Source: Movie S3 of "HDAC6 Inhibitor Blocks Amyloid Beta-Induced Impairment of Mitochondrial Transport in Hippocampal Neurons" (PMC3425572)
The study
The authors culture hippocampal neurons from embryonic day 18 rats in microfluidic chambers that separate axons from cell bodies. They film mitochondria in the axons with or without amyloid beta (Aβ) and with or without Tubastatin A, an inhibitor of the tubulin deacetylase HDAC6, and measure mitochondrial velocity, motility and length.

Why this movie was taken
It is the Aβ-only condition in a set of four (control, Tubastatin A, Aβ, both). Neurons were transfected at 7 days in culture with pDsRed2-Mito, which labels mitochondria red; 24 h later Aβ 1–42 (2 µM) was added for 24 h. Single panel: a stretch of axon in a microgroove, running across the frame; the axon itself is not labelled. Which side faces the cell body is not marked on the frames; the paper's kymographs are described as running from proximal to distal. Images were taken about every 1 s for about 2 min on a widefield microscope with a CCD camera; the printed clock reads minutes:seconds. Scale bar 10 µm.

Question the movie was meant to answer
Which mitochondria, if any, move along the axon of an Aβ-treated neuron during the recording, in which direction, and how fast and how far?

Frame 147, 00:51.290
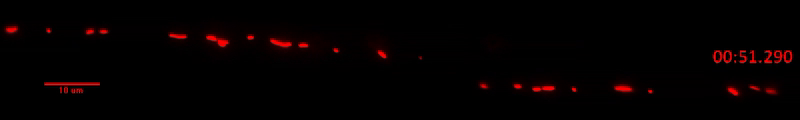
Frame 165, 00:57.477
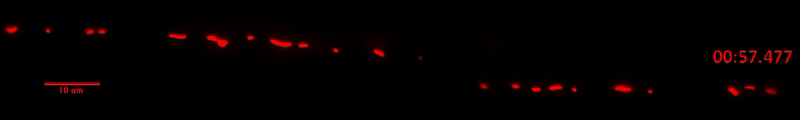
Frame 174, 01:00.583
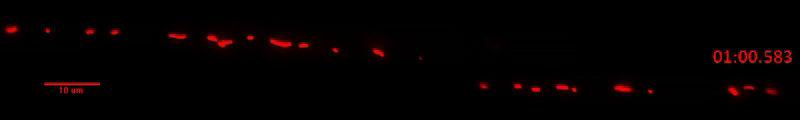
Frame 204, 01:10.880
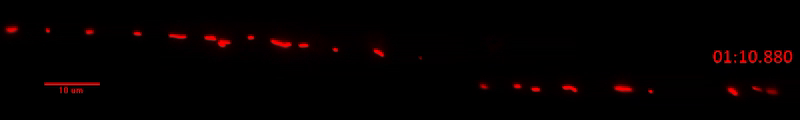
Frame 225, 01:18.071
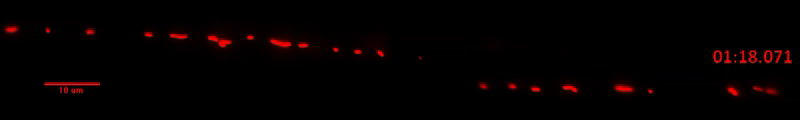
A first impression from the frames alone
One turning point stays nearly fixed while the opposite one varies, and the excursions shrink like a damped search around one site. Frames: on its outward side the first traveller pauses or turns at almost the same place at about 51-57, 87-88, 104, 108 and 110-112 s. These positions agree within roughly half a micrometre, about 2.5-2.8 µm centre to centre from the stationary mitochondrion. It overlaps that organelle only once, near 53 s. The opposite turning points fall in open axon at different places: after about 8 µm (78 s), then about 5 µm (99 s), then about 1 µm (106 s). The intervals between outward visits also shrink, from about 30 to 17 to 4 s, before a slow retreat at the end. Random motor switching would scatter turns on both sides. Inference: a localized cue on one side may reverse or capture the cargo, such as a microtubule end, an actin or syntaphilin docking zone, a calcium microdomain read by Miro, or an unlabelled vesicle cluster. The damping could be progressive capture, but three cycles could also arise by chance.

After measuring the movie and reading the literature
Shuttling mitochondrion turns repeatedly near one spot
One small mitochondrion in an amyloid-treated axon made several trips back and forth and turned around four times within about half a micrometre of the same place, but it also once went past that place, and one short track cannot show whether something there turned it or chance did.

Motors pull axonal mitochondria both ways, and many reverse. The question is whether one mitochondrion in an amyloid-treated axon was turned back by something at one place. The tests needed to name a cause (labelled microtubules, calcium, anchors, a longer film) cannot be run on this movie, so the cause stays untested.

What is seen, in one organelle: four of its six leftward turns after 51 s, at 57, 87, 104 and 108 s, lie 2.17-2.75 µm from a stationary neighbour. The other two do not: at 53 s it went on to about 0.6 µm, and at 93 s, left out by the first reader, it turned at 4.3 µm. Rightward turns are spread over 7.9 µm. At the end it drifts away rather than settling. The shrinking order of trips depends on the size of turn counted.

The statistics disagree. Resampling the organelle's own steps gives as tight a cluster in 17-24% of tracks and shrinking trips in 14%; permuting runs gives 0.11-0.17. These tests detect a planted barrier only 10-18% of the time. A held-out test is stronger. With the zone set by the turns at 57 and 87 s, two of three later turns fall inside it; chance does this in 2-17% of tracks across 24 settings, a planted barrier in 44-61%. That goes against pure chance, though the zone was proposed after the track had been seen. I put chance at about 0.5 and a local cue at about 0.45.

Clustered turns were found in 0 of 3 other movies; five automatic hits proved to be crossings or merges. The untreated axon has one mitochondrion with shrinking trips, but its turns drift, and it then leaves past them. So damping need not mean capture or amyloid; the control does not repeat the clustering.

Near the neighbour, visits after about 83 s run 0.2-0.3 µm to one side of the earlier path and dimmer, while the neighbour changes little. Brightness returns when it moves away, so bleaching is not the cause. A second track is an inference from few images.

The source paper's text and all four figures report mean velocity, motility and length, with no turning-site analysis found. Recurring mitochondrial pause foci, at stationary mitochondria and on free stretches, are published (PMC6579510), as are pauses and some reversals of vesicles at microtubule ends (PMC7873188). What is left is one organelle turning repeatedly near one place.

Verdict: observation partly confirmed; cause cannot be told.

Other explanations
1. A local cue that favours pausing or reversal near the neighbour (track end, anchoring, calcium, crowding by the neighbour): about 0.45. For: held-out test, four turns within 0.58 µm, rest at 2.5-2.8 µm. Against: overshoot at 53 s, 93 s turn, final drift; no marker imaged, so none of the candidate cues is tested.
1a. Within this, a change of track (about 0.1 of the 0.45): later visits are 0.2-0.3 µm aside and dimmer, which could explain why the 53 s visit went further. Against: the 57 s turn at 2.17 µm was on the earlier path, there are few images per bin, and the track itself is unlabelled.
2. Progressive capture (damping): below 0.05. It drifts away at the end, and the damped control shuttler escaped.
3. Artefact: below 0.02. Repeats removed; neighbours wander mostly under ~0.2 µm until the last images, while the mover travels up to 10 µm.
4. Amyloid effect: untestable with one axon per condition. Shrinking trips also occur in the control; clustering was not found there.

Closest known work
Nearest: PMC6579510 (opened; eLife 2019, zebrafish): 16 mitochondria over one axon stretch pause at recurring foci, many at stationary mitochondria, others on free stretches; cytoskeleton, calcium or substrate proposed. Same: recurring local sites. Differs: pauses by many organelles, in vivo. Left as new: repeated turns by a single organelle near one place, n=1, cause unknown.
PMC7873188 (passages opened; Sci Rep 2021, C. elegans): vesicles pause at microtubule ends, where reversals are few but slightly more frequent. Differs: vesicle precursors, worm.
PMC5084152 (passages opened): axonal mitochondria show a 'dynamic pause' of fast oscillatory switching, modelled as stochastic tug-of-war; usually <15 s and no site.
PMC4865487 (passages opened): mouse hippocampal axonal mitochondria reverse, and some reverse then pause; no turning-site analysis.
PMC10662051 (abstract only): vesicles with kinesin and dynein reverse without regulators.

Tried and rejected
Threshold centroids failed at merged frames 150-156, so two-Gaussian fits were used. Bleaching was rejected as the cause of dimming: the mover returns to ~7200 at 97-101 s. My earlier statement that the control shuttler shows much the same pattern was too broad: the control shares shrinking trips, not clustered turns. My earlier reliance on non-significant cluster tests was weakened by their 10-18% power and by the held-out test, which favours a zone in most settings. Five census hits in other movies were rejected as crossings or merges. Cannot be run here: docking after 124 s, and microtubule, calcium or anchor markers.

